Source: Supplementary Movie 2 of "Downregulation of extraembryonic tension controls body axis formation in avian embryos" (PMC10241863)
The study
The authors examine the mechanics of the vitelline membrane, the protein sheet around the yolk to which the rim of the early embryo is attached. They alter its tension in various ways and follow how the embryo changes shape.

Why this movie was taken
It shows a wild-type embryo cultured outside the egg on windowed filter paper, with a second windowed filter added at about 36-40 h of incubation (a "filter sandwich", SW). The second filter is meant to limit how far the membrane and extraembryonic tissues can move or stretch. Movie 1 is the single-filter control. Transmitted light, no fluorescent marker, 5x objective, stitched tiles (straight brightness seams come from tiling). Anterior is left. Scale bar 500 µm. The printed clock runs from about 4 h 30 min to 25 h 30 min over 61 frames (about 21 min apart if evenly spaced). The authors say filming starts about 0.5 h after adding the filter; how this relates to the clock is unclear.

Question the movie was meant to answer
How do the shape and size of the body axis change over time in a sandwiched embryo?

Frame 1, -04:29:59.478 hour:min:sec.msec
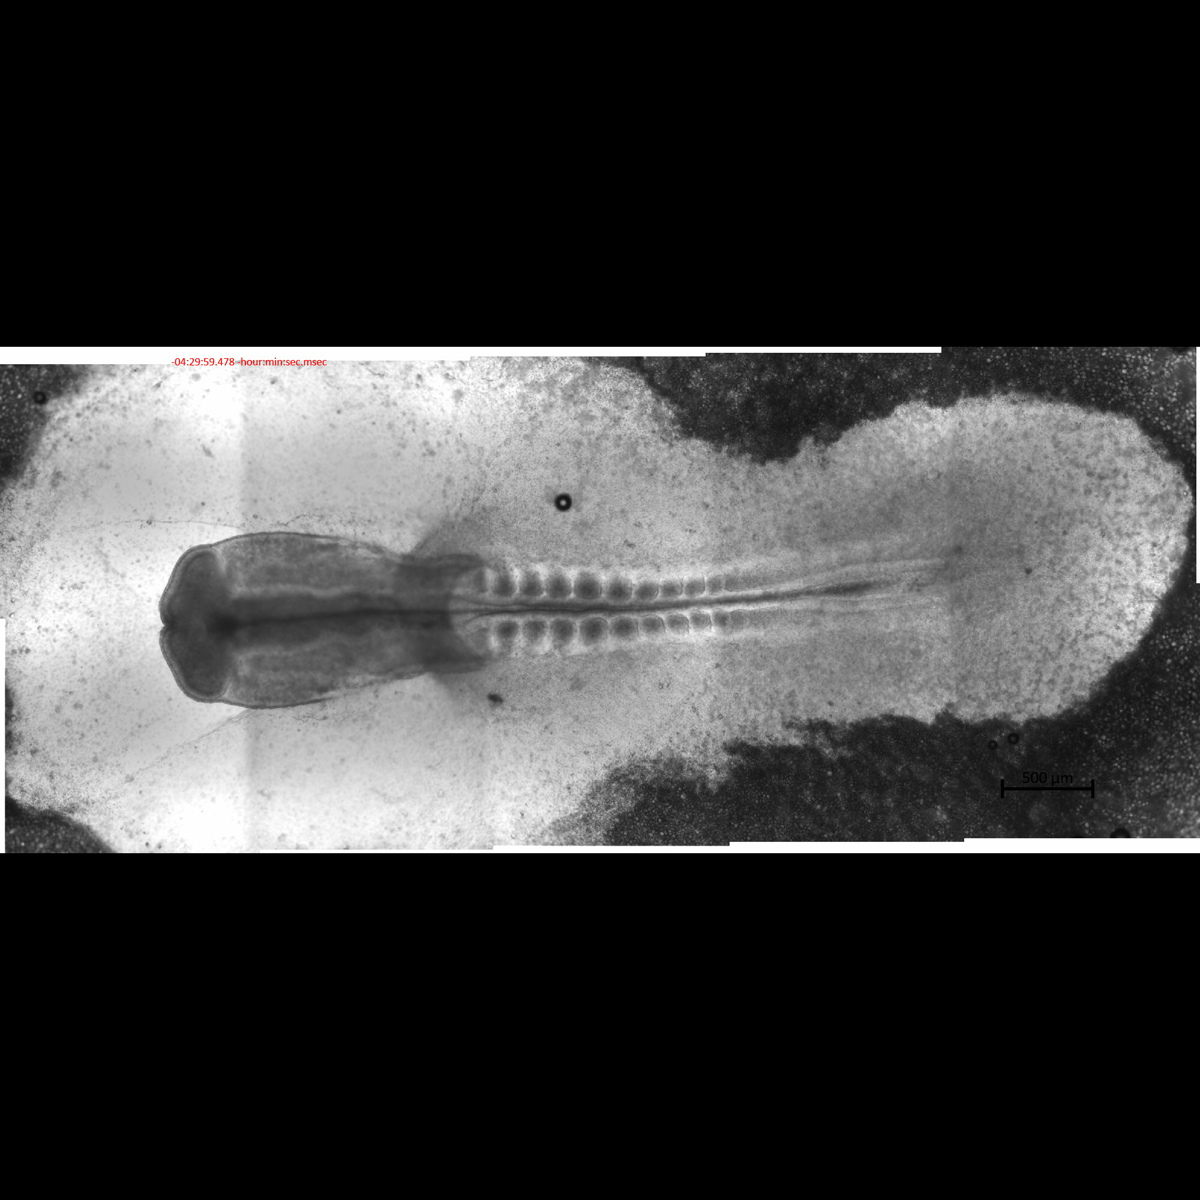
This chick embryo is building its body from head to tail while lying flat on the vitelline membrane. The rim of the extraembryonic tissue crawls outward on this protein sheet in normal development (PMC9490332), keeping the sheet and the blastoderm under tension. Meanwhile the posterior progenitors supply cells for axis elongation, the presomitic mesoderm segments into somites, and the neural plate folds into a tube. The second filter should restrict stretching of the membrane and extraembryonic tissue, so the movie tests how much the axis's length, width and straightness depend on that mechanical surround.

The embryo now has about ten or eleven somite pairs, the first half hidden, roughly stage HH10. The forebrain has bulged sideways into broad optic vesicles, about 0.9 mm across together, and the midline notch at its tip probably marks the closing anterior neuropore. Behind the head, the arched edge just ahead of the somites is probably the anterior intestinal portal, with the heart-forming region beside it. Smaller, fainter somites toward the tail are the youngest, and they lead into unsegmented mesoderm and the node–streak region. The axis is nearly straight and about 4.4 mm long, within a translucent area pellucida bordered by the dense, yolk-rich area opaca. One frame cannot reveal tension, so this is the baseline.

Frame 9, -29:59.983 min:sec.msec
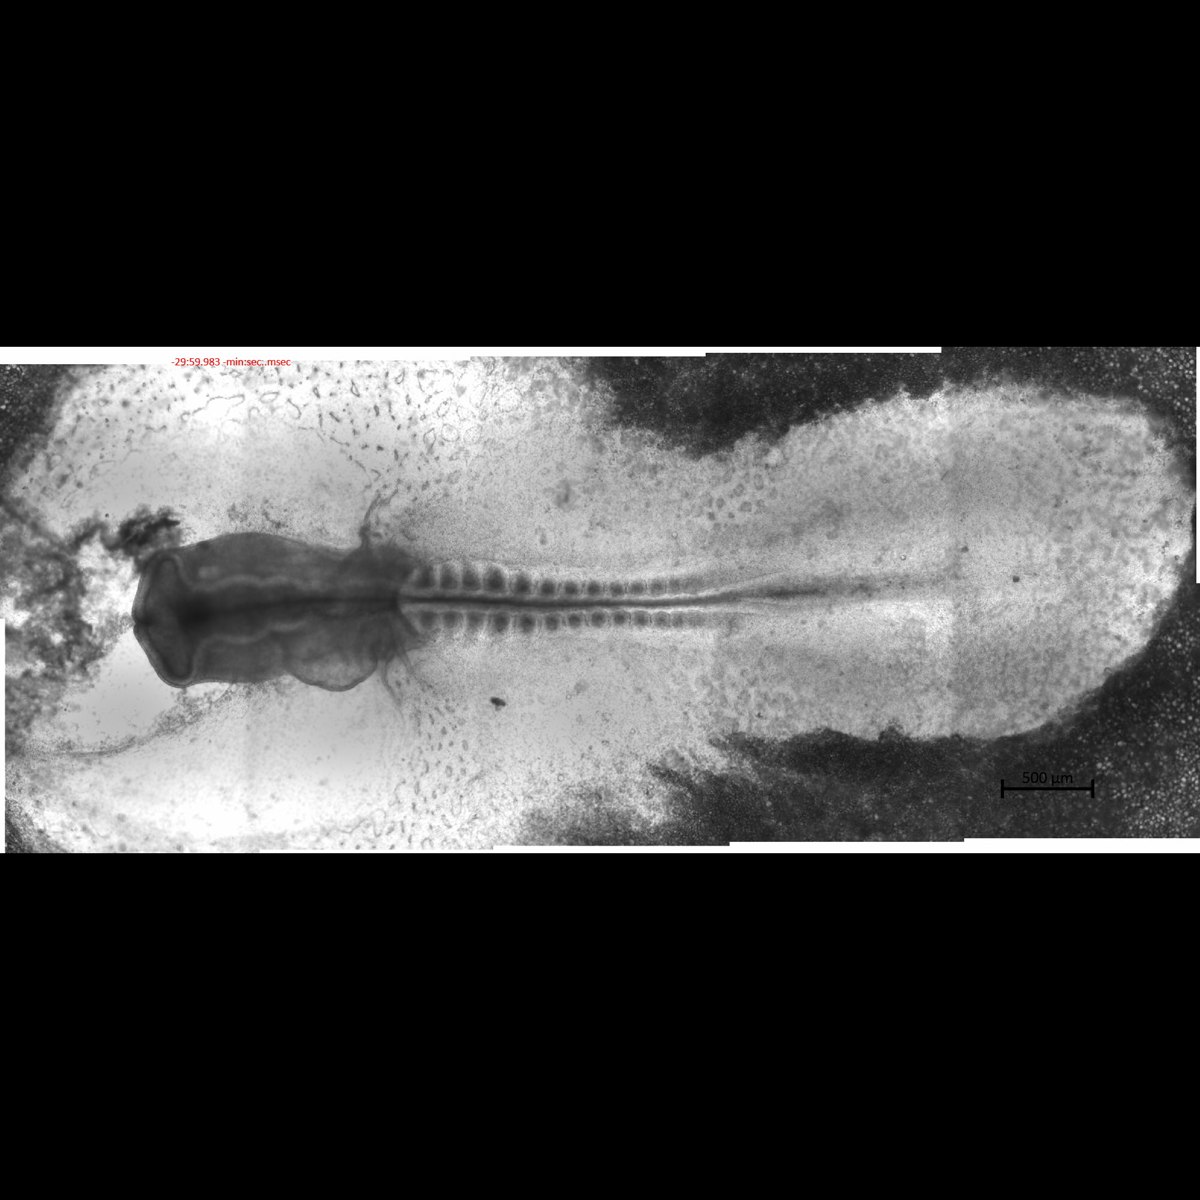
Over these four hours (the clock's minus sign is real, counting toward zero in half-hour steps), the embryo keeps segmenting while the front of its axis shortens and the rear stretches. About three somite pairs form, consistent with the chick's usual 90-minute rhythm. The somites slide forward by about 0.5 mm past a stationary speck, probably on the membrane, but the head tip advances only 0.15 mm and the faint tail end hardly moves. Tissue ahead of the somites is therefore compacted while the unsegmented rear lengthens, so the head-to-youngest-somite distance barely changes. Nearly half of the slide comes in one hour, between −4 and −3 h, as clumped material gathers ahead of the head; a sudden loss of tension or a tear there is possible, but the clump could be debris. The intestinal portal advances less than the somites, about 0.3 mm, so it moves tailward relative to them as the foregut lengthens.

Optic vesicle span falls from about 0.9 to 0.75 mm, and the somite rows draw slightly closer to the midline. Reduced outward pull could allow this, but normal morphogenesis also narrows the axis. The posterior area pellucida does not shrink yet.

The heart tube now bulges to one side, probably starting to loop, while forming vitelline veins fan out beside the intestinal portal and blood islands darken into a plexus.

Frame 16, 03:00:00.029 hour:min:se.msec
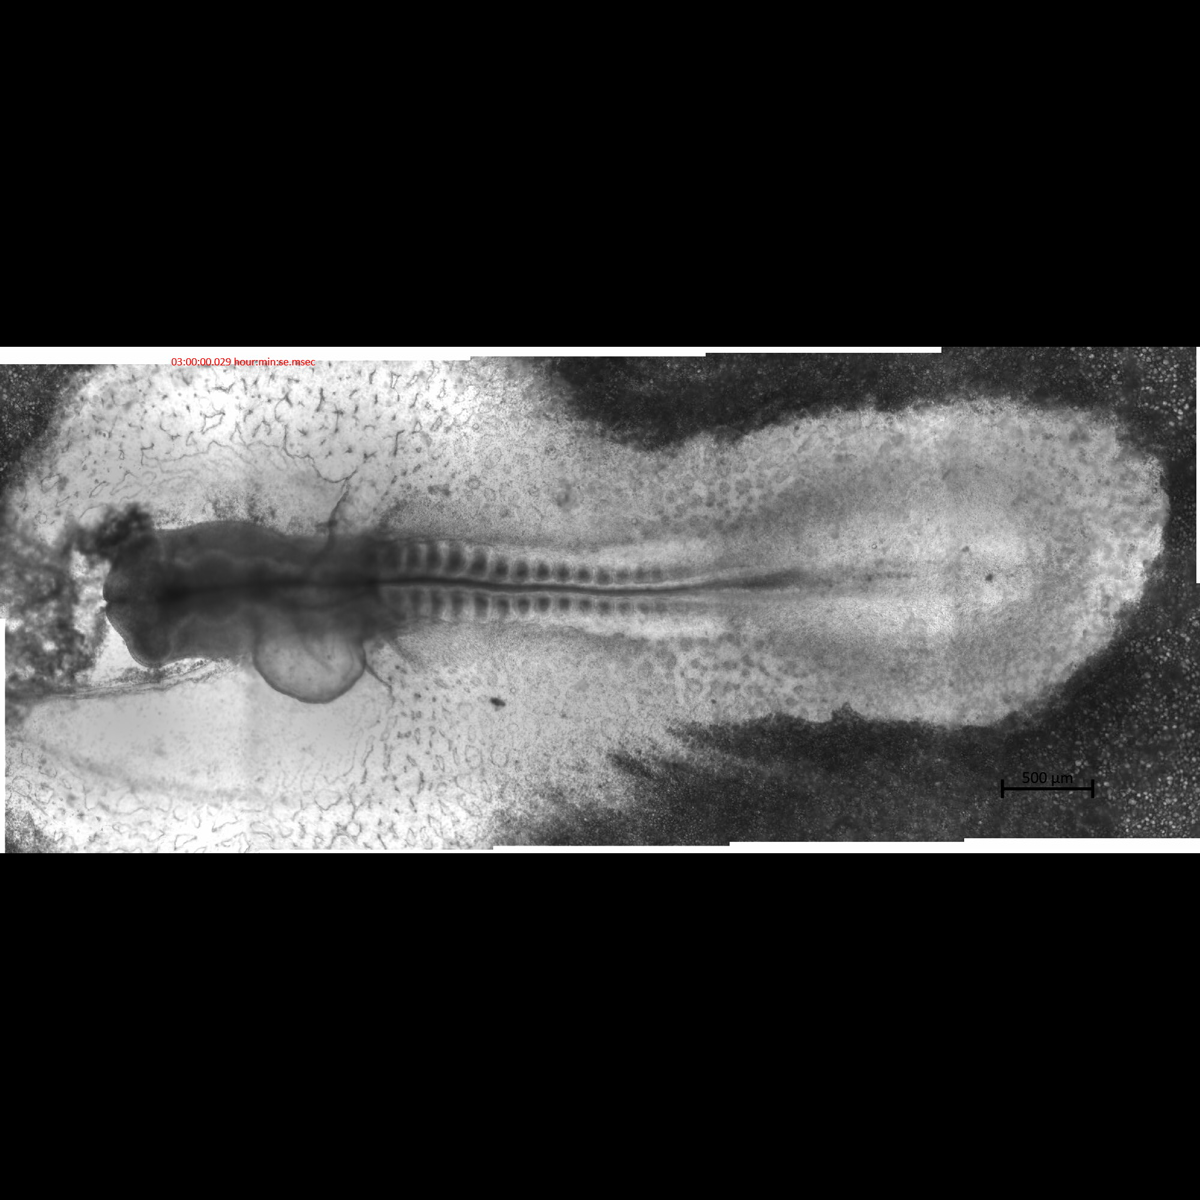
The embryo keeps segmenting, but its front compacts while its rear stretches, so it gains little overall length. About two new somite pairs appear in 3.5 hours, and the head-to-youngest-somite distance stays near 3.1 mm. The head slides forward about 0.15 mm, the anterior somites 0.2 mm and somites farther back 0.3 mm, so seven successive somite lengths shrink together by about a tenth. Tissue near the tail moves forward less than those somites, so the region between them lengthens.

The area pellucida now shrinks, its posterior and lateral edges drawing inward. Weaker outward pull would explain this, but active tissue contraction could too.

The heart-region bulge swells abruptly between 1.5 and 2 hours into a pale, thin-walled sac about 0.6 mm wide, then holds its size. The single-filter control embryo grows a similar pale sac about 0.5 mm wide, over roughly three hours, so this is probably the normal looping heart and its pericardial space; only its abruptness here is unusual.

The forebrain pushes against the clump and loses its sharp outline, perhaps as it begins bending ventrally, although overlying material obscures it. Blood islands are joining into a more continuous plexus, and the vitelline vein is better defined.

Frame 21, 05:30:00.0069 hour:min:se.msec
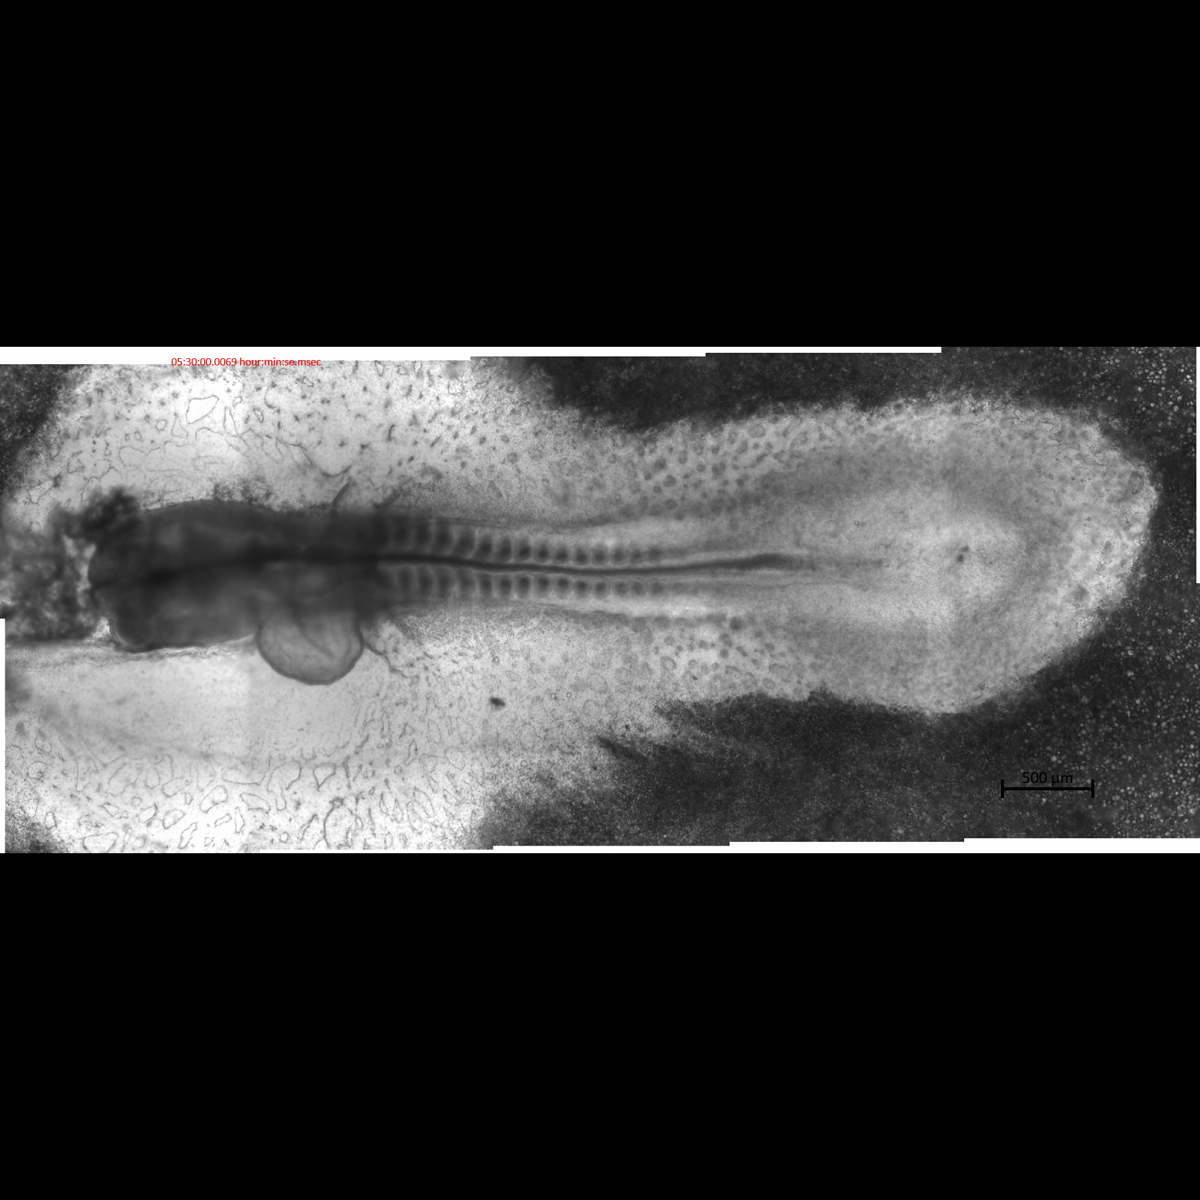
The embryo keeps adding somites, probably one or two pairs in 2.5 hours, near the usual rhythm, while the head-to-youngest-somite distance remains about 3.1 mm. Compaction continues more slowly: the head and the oldest visible somites advance about 0.07–0.09 mm, but somites farther back about 0.12 mm, closing up behind them.

The axis also drifts about 0.1 mm sideways, away from the heart side, past the stationary speck. Nearly half of this comes in a single half-hour, between 4.5 and 5 hours, when the head, heart and trunk jump together sideways and forward while the surrounding blastoderm hardly moves. That is too sudden and too local for growth; the embryo proper probably slipped over the membrane or its tissue anchorage gave way. The posterior pellucida border meanwhile retracts about 0.1 mm.

The optic vesicles lose their angular outline as the head rounds and its inner brain contours blur. Tissue thickening or early flexure could do this, though defocus contributes. Compression against the clump ahead is also possible.

The heart-region sac stays about 0.6 mm wide. Anterior vessels form more open loops, and denser patches beside the posterior trunk become more distinct, probably as the plexus remodels and lumens open between them.

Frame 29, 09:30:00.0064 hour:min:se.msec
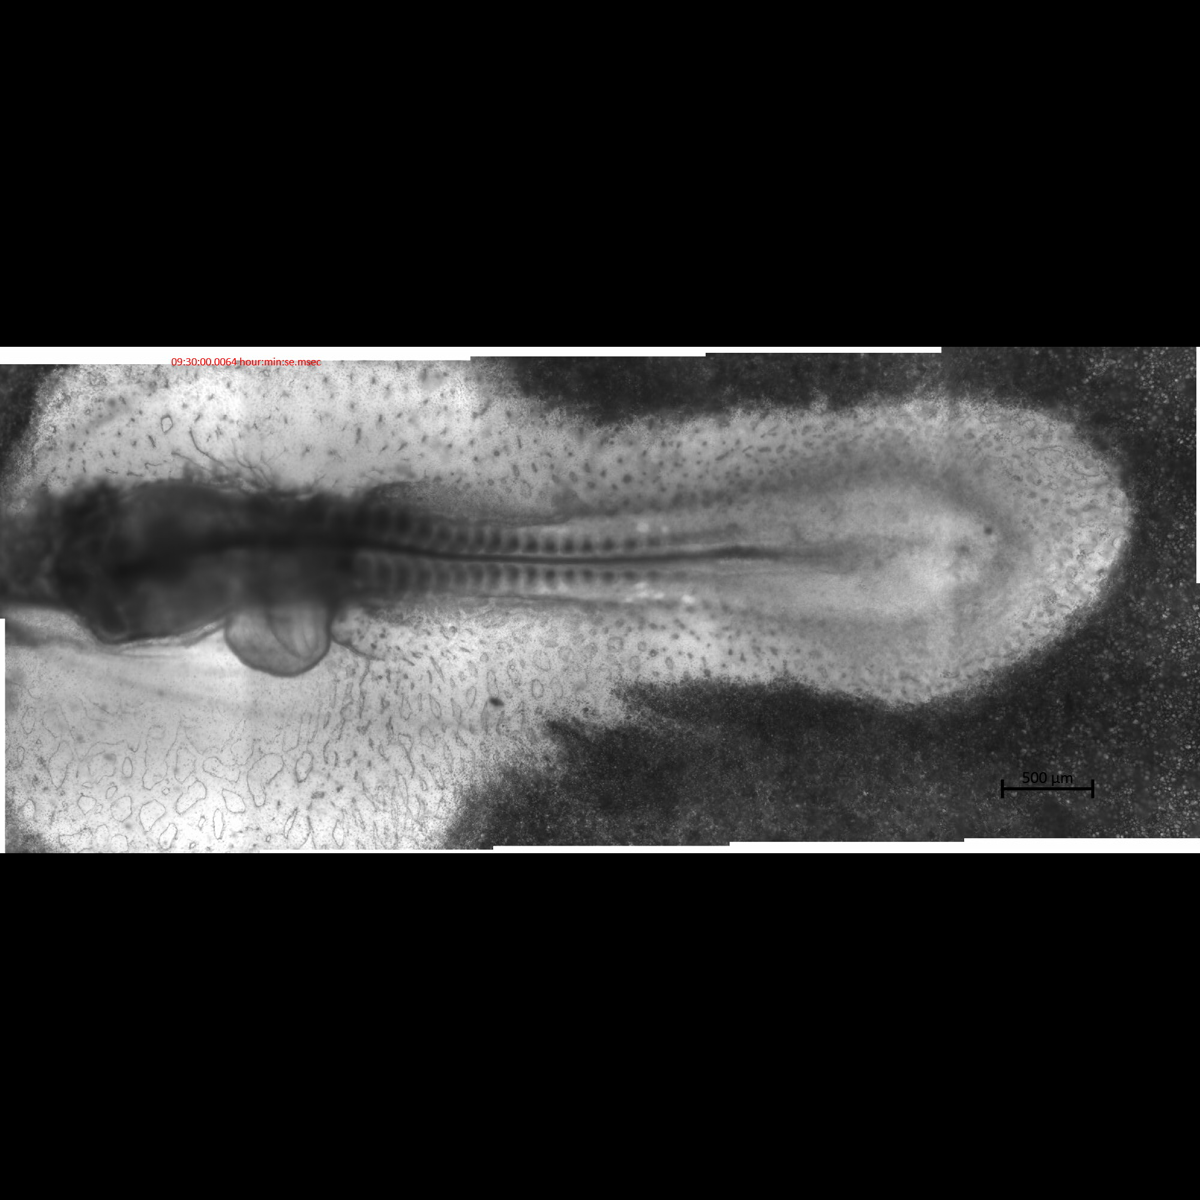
The trunk now pushes forward faster than either end of the embryo. Trunk somites advance about 0.22–0.27 mm past the stationary speck, the heart and head only about 0.17 mm, and the posterior pellucida border about 0.1 mm. The tissue between heart and trunk is therefore squeezed, while the tissue behind the somites lengthens. About two new somite pairs form at the rear of the series despite growing blur, roughly replacing what compaction takes up, so the head-to-youngest-somite distance grows only slightly, if at all. Uneven pull from the surrounding tissue or sliding on the membrane could carry the trunk forward, and tail-end growth pushing against the trunk could contribute.

The oldest somite pairs grow broader across the axis as they shorten along it, which fits their normal maturation but also lengthwise compression.

The head closes the gap to the clump by 7 hours, and doubled contours appear around it, perhaps an amniotic head fold or buckled tissue. The heart-region sac holds its size, but a curved internal contour sharpens, probably the looping tube.

Rounded patches beside the trunk shrink to small spots, and the anterior meshes shrink on the side opposite the heart. This fits widening vessel lumens squeezing the tissue pillars between them, though blood flow cannot be seen.

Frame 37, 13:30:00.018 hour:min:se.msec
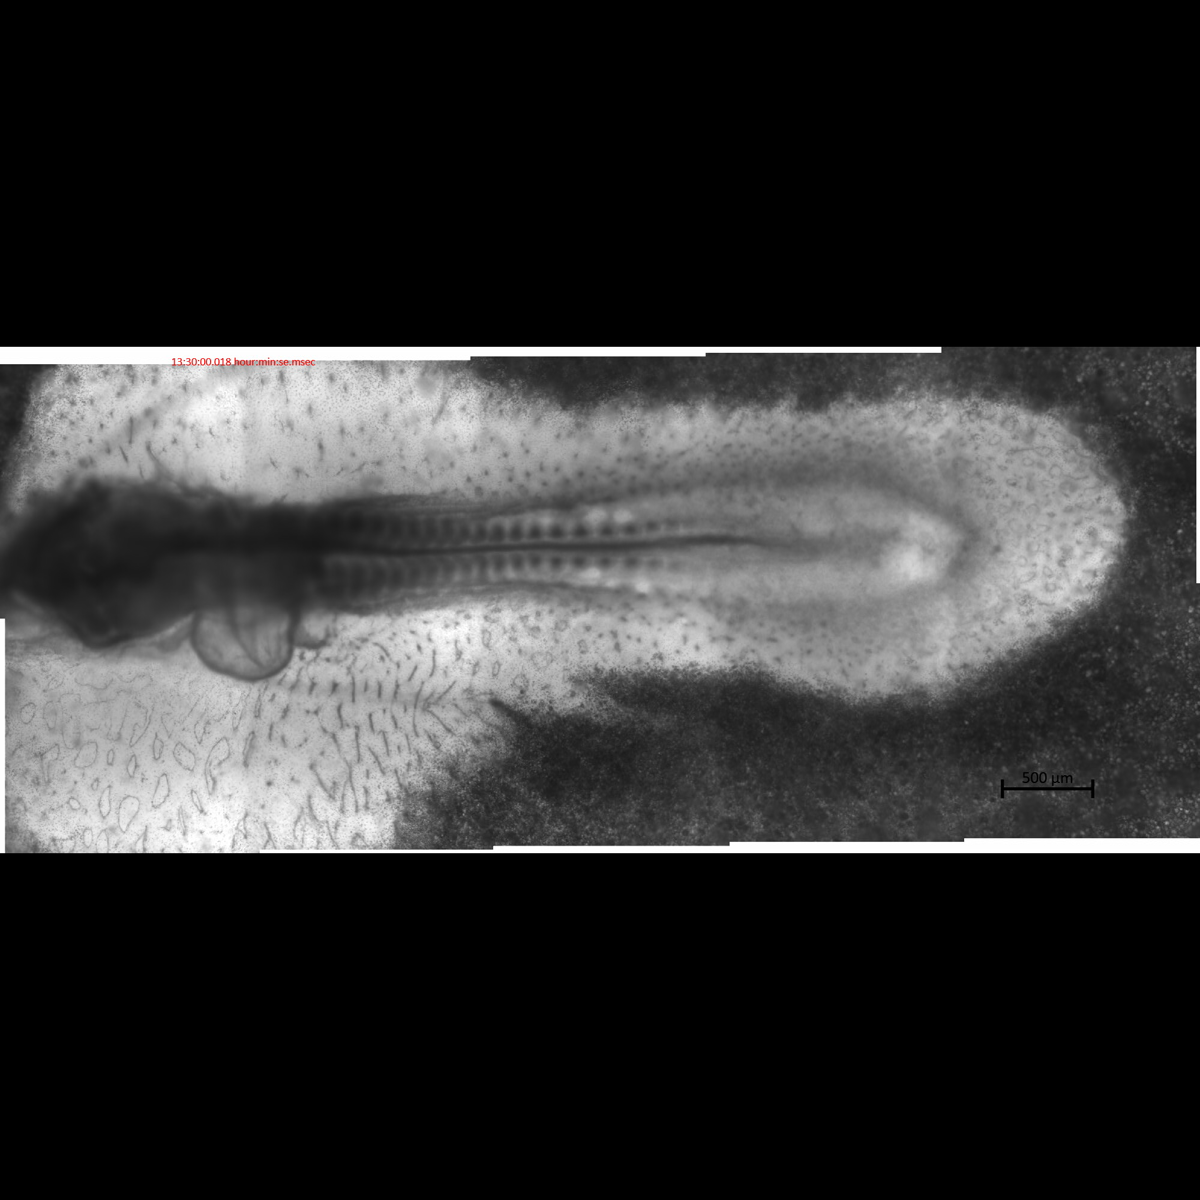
The embryo keeps segmenting, and growth at its rear now roughly keeps pace. Two or three somite pairs become recognisable behind the earlier ones, yet the stretch from the youngest somite to the tail end stays about 1.1 mm, so new posterior tissue replaces the mesoderm that segments. Somites slide forward by 0.25–0.29 mm, the heart by 0.2 mm and the arched tail end by about 0.15 mm, so the tissue behind the somites lengthens while the part between heart and trunk shortens slightly. The head merges with the clump and runs out of view, so its length cannot be judged.

The posterior pellucida border barely moves, unlike before, so the axis is now sliding forward within it. The tail end sharpens into a V, perhaps an early caudal fold or tail bud taking shape.

On the heart's side, the area opaca advances about 0.3 mm forward, reaching the stationary speck. The tissue islands between vessels become slender, aligned slits that converge in a fan. Lumen widening alone would not explain this alignment; blood flow or directional tissue strain probably contributes. The cardiac sac keeps its size, while its internal contours become more V-shaped, consistent with continued looping.

